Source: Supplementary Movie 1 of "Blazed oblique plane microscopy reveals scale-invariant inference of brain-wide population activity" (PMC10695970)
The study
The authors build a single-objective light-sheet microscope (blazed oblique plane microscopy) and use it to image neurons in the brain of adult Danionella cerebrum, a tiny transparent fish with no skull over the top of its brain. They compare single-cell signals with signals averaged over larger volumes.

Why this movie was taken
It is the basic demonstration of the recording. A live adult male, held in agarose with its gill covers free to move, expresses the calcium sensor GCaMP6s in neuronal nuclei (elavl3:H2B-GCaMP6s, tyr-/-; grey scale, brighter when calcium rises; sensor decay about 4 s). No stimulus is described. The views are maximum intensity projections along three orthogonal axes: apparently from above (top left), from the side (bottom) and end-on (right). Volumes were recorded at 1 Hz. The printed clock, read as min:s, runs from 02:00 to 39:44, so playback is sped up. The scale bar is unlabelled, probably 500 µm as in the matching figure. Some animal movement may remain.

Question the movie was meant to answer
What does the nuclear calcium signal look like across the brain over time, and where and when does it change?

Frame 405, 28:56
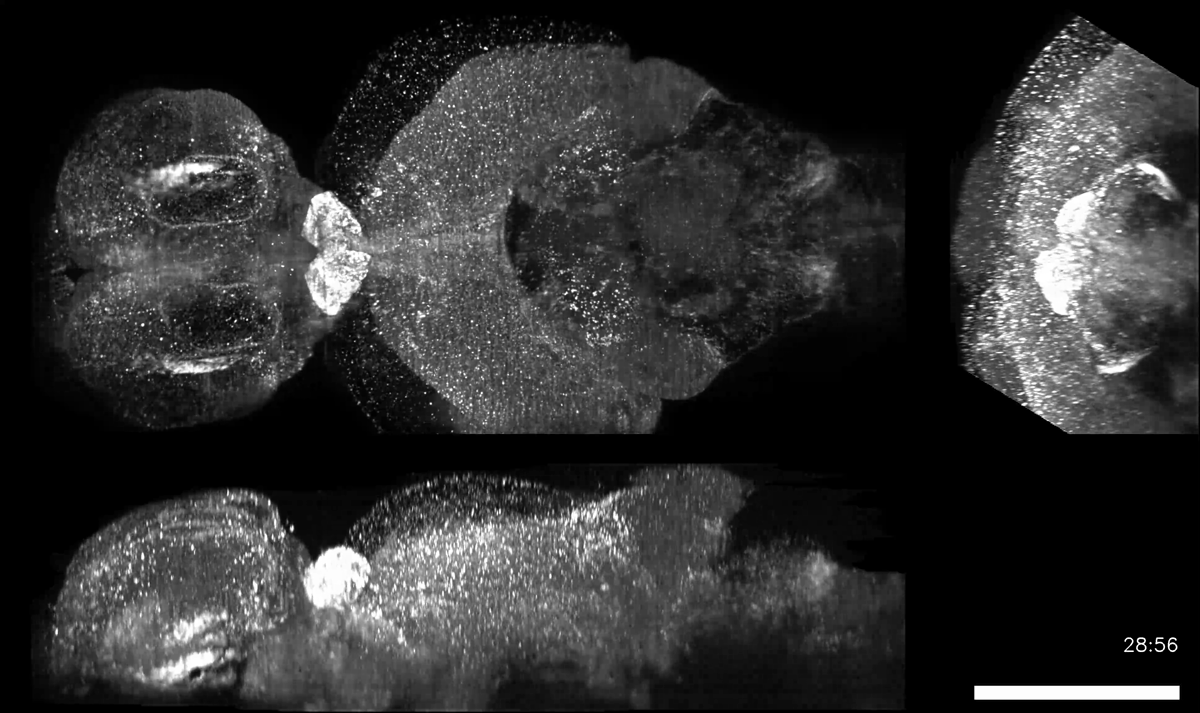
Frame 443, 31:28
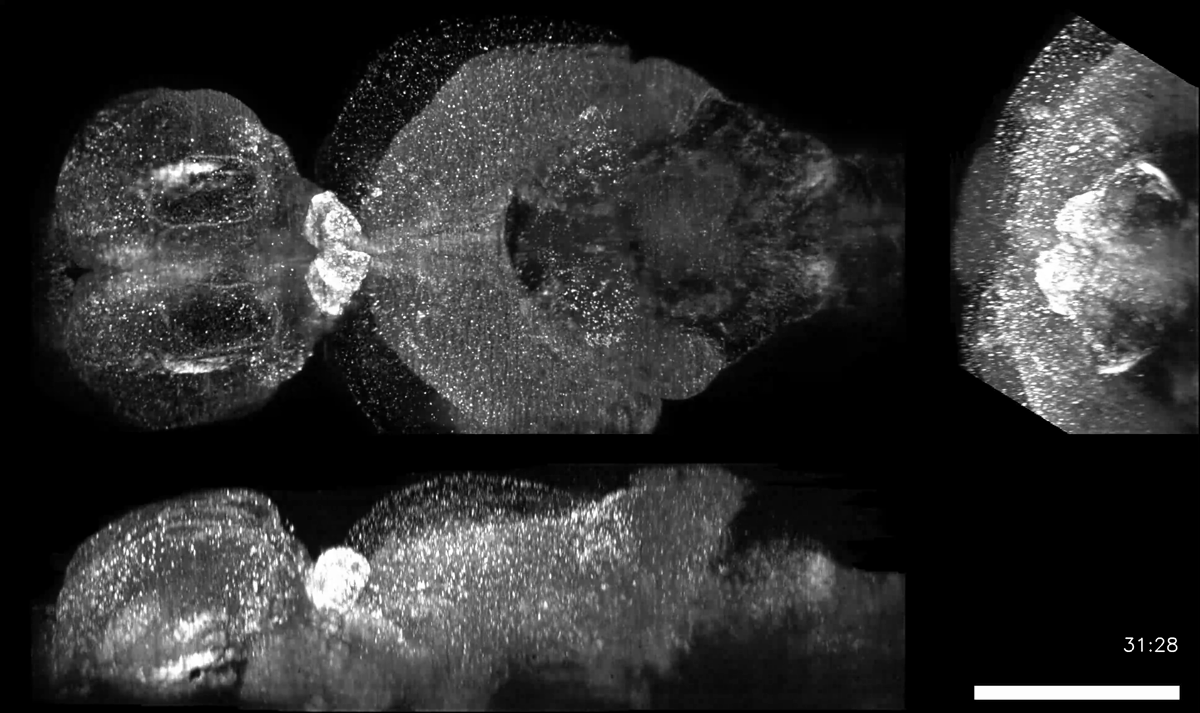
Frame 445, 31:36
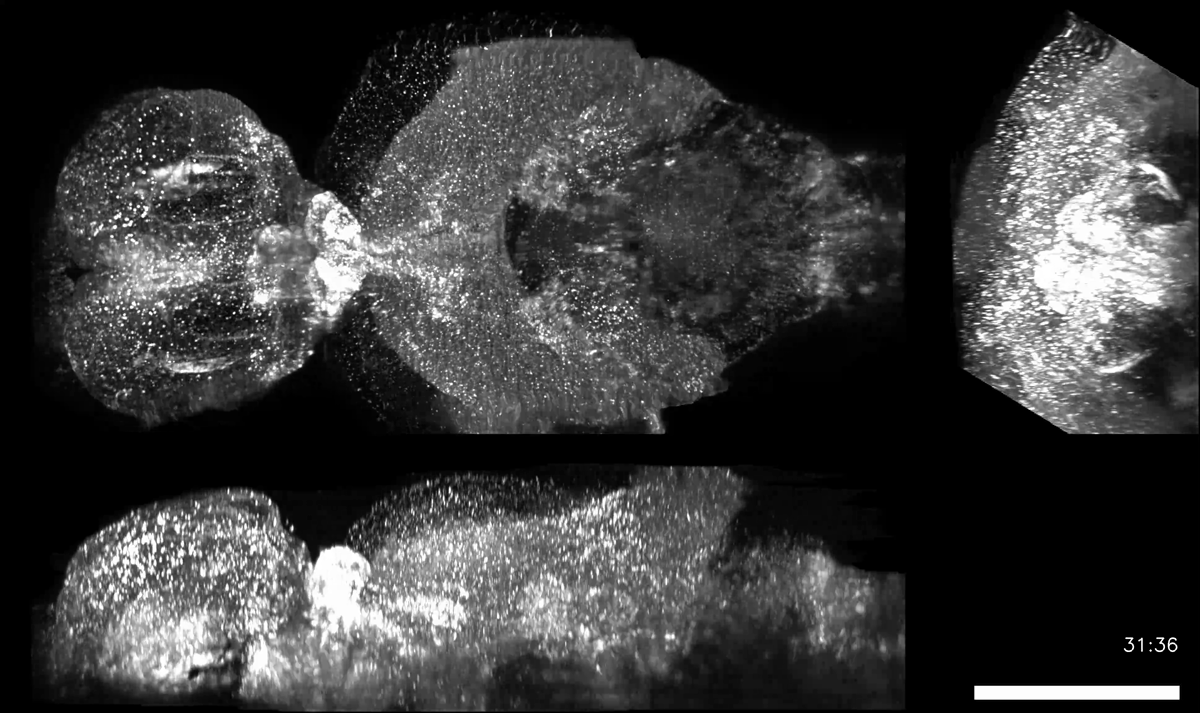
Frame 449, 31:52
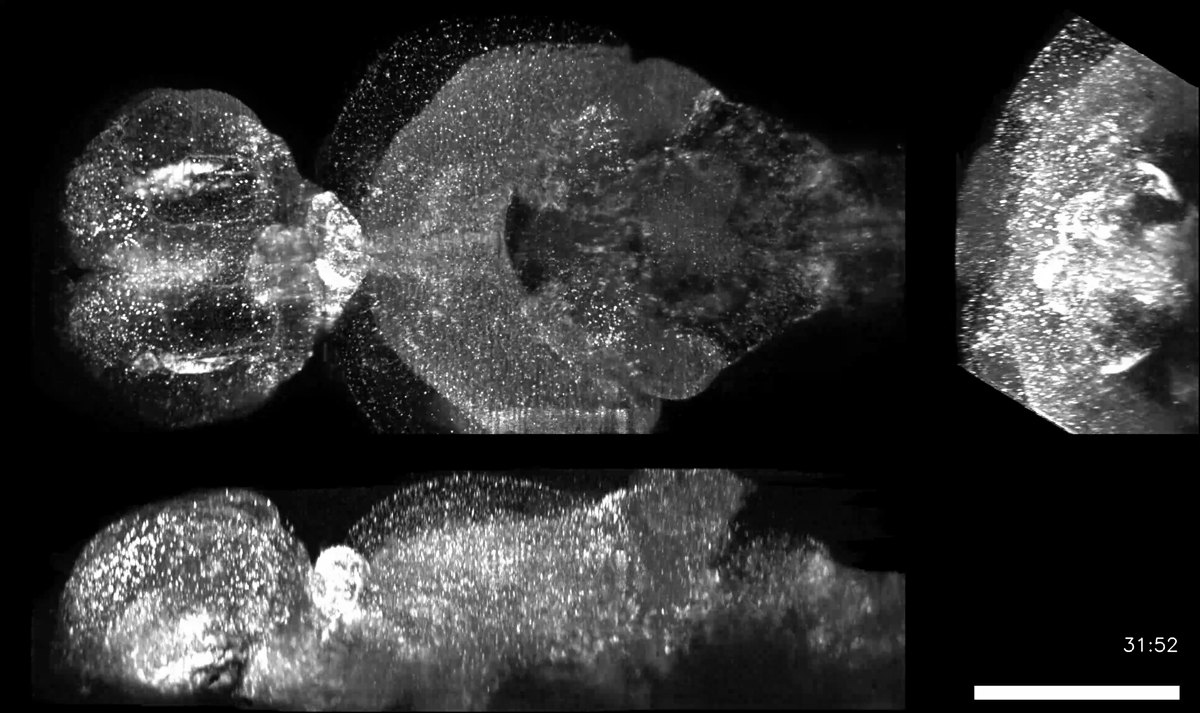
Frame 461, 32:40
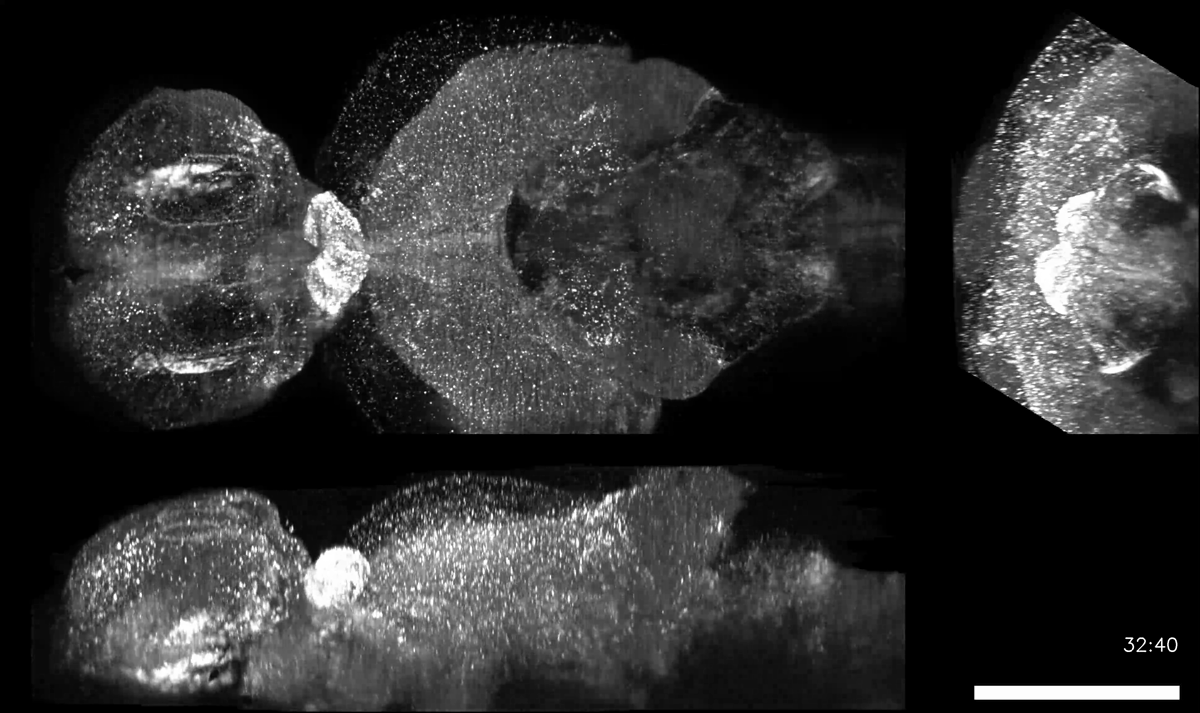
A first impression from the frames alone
The habenular split starts before the third large event and before visible movement. Seen: from 31:20 the habenular centre is about a tenth brighter and the rim 6-8% dimmer, while the diencephalic patch and anterior telencephalon have risen only a few per cent and outlines are steady. The multi-region rise and shifted edges appear at 31:36. The split is the earliest change found, about 16 s ahead, which slow nuclear calcium alone would not easily explain. Inference: habenular cells, or a neuromodulatory input to them, may change state before the fish struggles. It is one case and the early change is small, so chance fluctuation is the main rival.

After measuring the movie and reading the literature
Habenula splits before one of four large events
In a tiny transparent fish, the inside of the habenula brightened and its rim dimmed about 16 seconds before one of four large brain-wide events, more strongly than the rest of the brain would predict, but equally strong splits passed without a large event, so it cannot be called a warning sign.

What is missing comes first: there is no tail or gill record, no second fish, and no order can be read inside a 4-s movie frame. Lead, cause and mechanism are therefore untested.

The habenulae are the two bright knobs between forebrain and tectum. The first reader saw their centre brighten and rim dim about 16 s before the third large event. The pixels confirm it. Centre rises about 8 % and rim falls about 8 % at frame 441, against scatter of 1-2 %, in both lobes. Displacement changes only at 445. With masks taken from other surges, the step is at the 98th percentile of 411 quiet windows.

My first report said several regions stirred equally in that frame. That was too strong. Its best spots lay in the side and end-on views, where they overlap or adjoin the bright mass likely to be the habenula. With fixed masks, diencephalon and midbrain do jump at 441 (95th and 97th percentile of quiet jumps), but over 441-444 all other regions stay at the 74-89 percentile. Top-view regions predict only about a quarter of the split; none of 515 held-out windows leaves as large a remainder. The window was chosen for being large, so that figure flatters it. The habenula is thus the clearest early change, not proven the first.

Does it foretell? The split belongs to brain-wide events in general: 7 of 7 events picked without the habenula carry it, and 6 of 7 maps exceed the 95 % null. A clear step comes before 1 of 4 large events (0.008, 0.075, 0.157, 0.006; p=0.10). Three comparable splits, at 105-109, 138-145 and 166-173, had no large event after them, the first reader's own refutation test, though two came with smaller activity elsewhere. At 141, as at 441, no whole region stood out. Order is mixed: the split is a frame ahead at 168, level at event 1, and behind some region at events 2 and 4.

The source paper's searched text does not name the habenula. Fig. 3b plots broad coupling of a cell at or near it, on a scale that cannot show opposed cells; Fig. 2 ends before event 3. The other movies are depth stacks. Anticorrelated habenular clusters are known in zebrafish (PMC12325729); the centre-rim layout and its tie to events in this one fish are what is left.

Best reading, about 60 %: a recurring opposed habenular state that accompanies brain-wide events and sometimes occurs nearly alone, once before event 3. A real habenular lead: about 15 %.

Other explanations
1) Habenular change comes first and raises the chance of a large event (first reader). For: split is the strongest change at 441-444, larger than the rest of the brain predicts, no displacement until 445, split ahead by one frame at 168. Against: clear lead in 1 of 4 events, p=0.10; 105-109, 138-145, 166-173 not followed; at event 2 the telencephalon crosses threshold at 373 and the split at 376; at event 4 midbrain and caudal brain at 534, split at 535; at event 1 same frame. About 15 %.
2) Chance: an independent habenular split happened to fall before event 3. For: 5.8 % of all windows have as large a step. Against: the split is held from 441 to 444 and runs into the event. About 15 %.
3) A weak first stage of event 3 across several regions, perhaps a subtle movement from 31:20. For: diencephalon and midbrain jump in frame 441. Against: their sustained rise is within the ordinary range and whole-region means show nothing. About 7 %; untestable without tail tracking.
4) Motion, depth tilt, projection or saturation. Against: no displacement at 441, opposite signs side by side, both lobes, same map elsewhere. A depth tilt is not fully excluded. About 3 %.

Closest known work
Nearest: PMC12325729 (opened by passages). Zebrafish habenula clusters show spontaneous activity correlated among neighbours and robustly anticorrelated across clusters, largely forebrain-driven; stimulating one dorsal habenula cell mostly inhibits others. Same: opposed, spatially grouped, spontaneous habenular activity. Left as new: a centre-rim layout in one adult Danionella, tied to 7 of 7 brain-wide events, and one early case.
PMC12284069 (opened by passages): spontaneous tail beats in juvenile zebrafish come with calcium rises in ventral habenula astroglia; in mouse, coping-locked lateral habenula neurons. Differs: no opposed rim, no lead.
PMC9450562 (opened by passages): resting zebrafish habenula, principal components with mixed-sign loadings; no movement link in passages read.
PMC12889612 and PMC13104814 (opened by passages): brain-state and oxygen studies; no such forerunner in passages returned.
PMC13736696 (opened by passages): adult Danionella; no habenula passage.
PMC8260785 (abstract only): activity rises seconds before spontaneous saccades, so multi-second pre-movement activity is known.

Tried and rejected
My first report is corrected here. (a) It called two spots with z 8-10 'caudal medulla'; they lie at x 1086 and 1102, in the end-on view, where the bright mass likely to be the habenula spans x 1020-1109. (b) The 'tissue under the habenula' spot at (348,618) and the ventral side-view box overlap the bright mass at x 306-383, y 546-623. Both are withdrawn as independent evidence, and so is the R2 of 0.85 and residual of 0.082 in a check, replaced by the top-view model of a check. (c) The remaining spots in a check were chosen on 441-444 and fall short of a fair test.
Earlier: phase correlation missed the motion at events, replaced by least squares, which sees it; geometric centre/rim masks diluted the split; one PCA component was edge toggling; a check ended in a format error, repeated; the quiet-window count of strong blocks does not make 441-444 unusual.

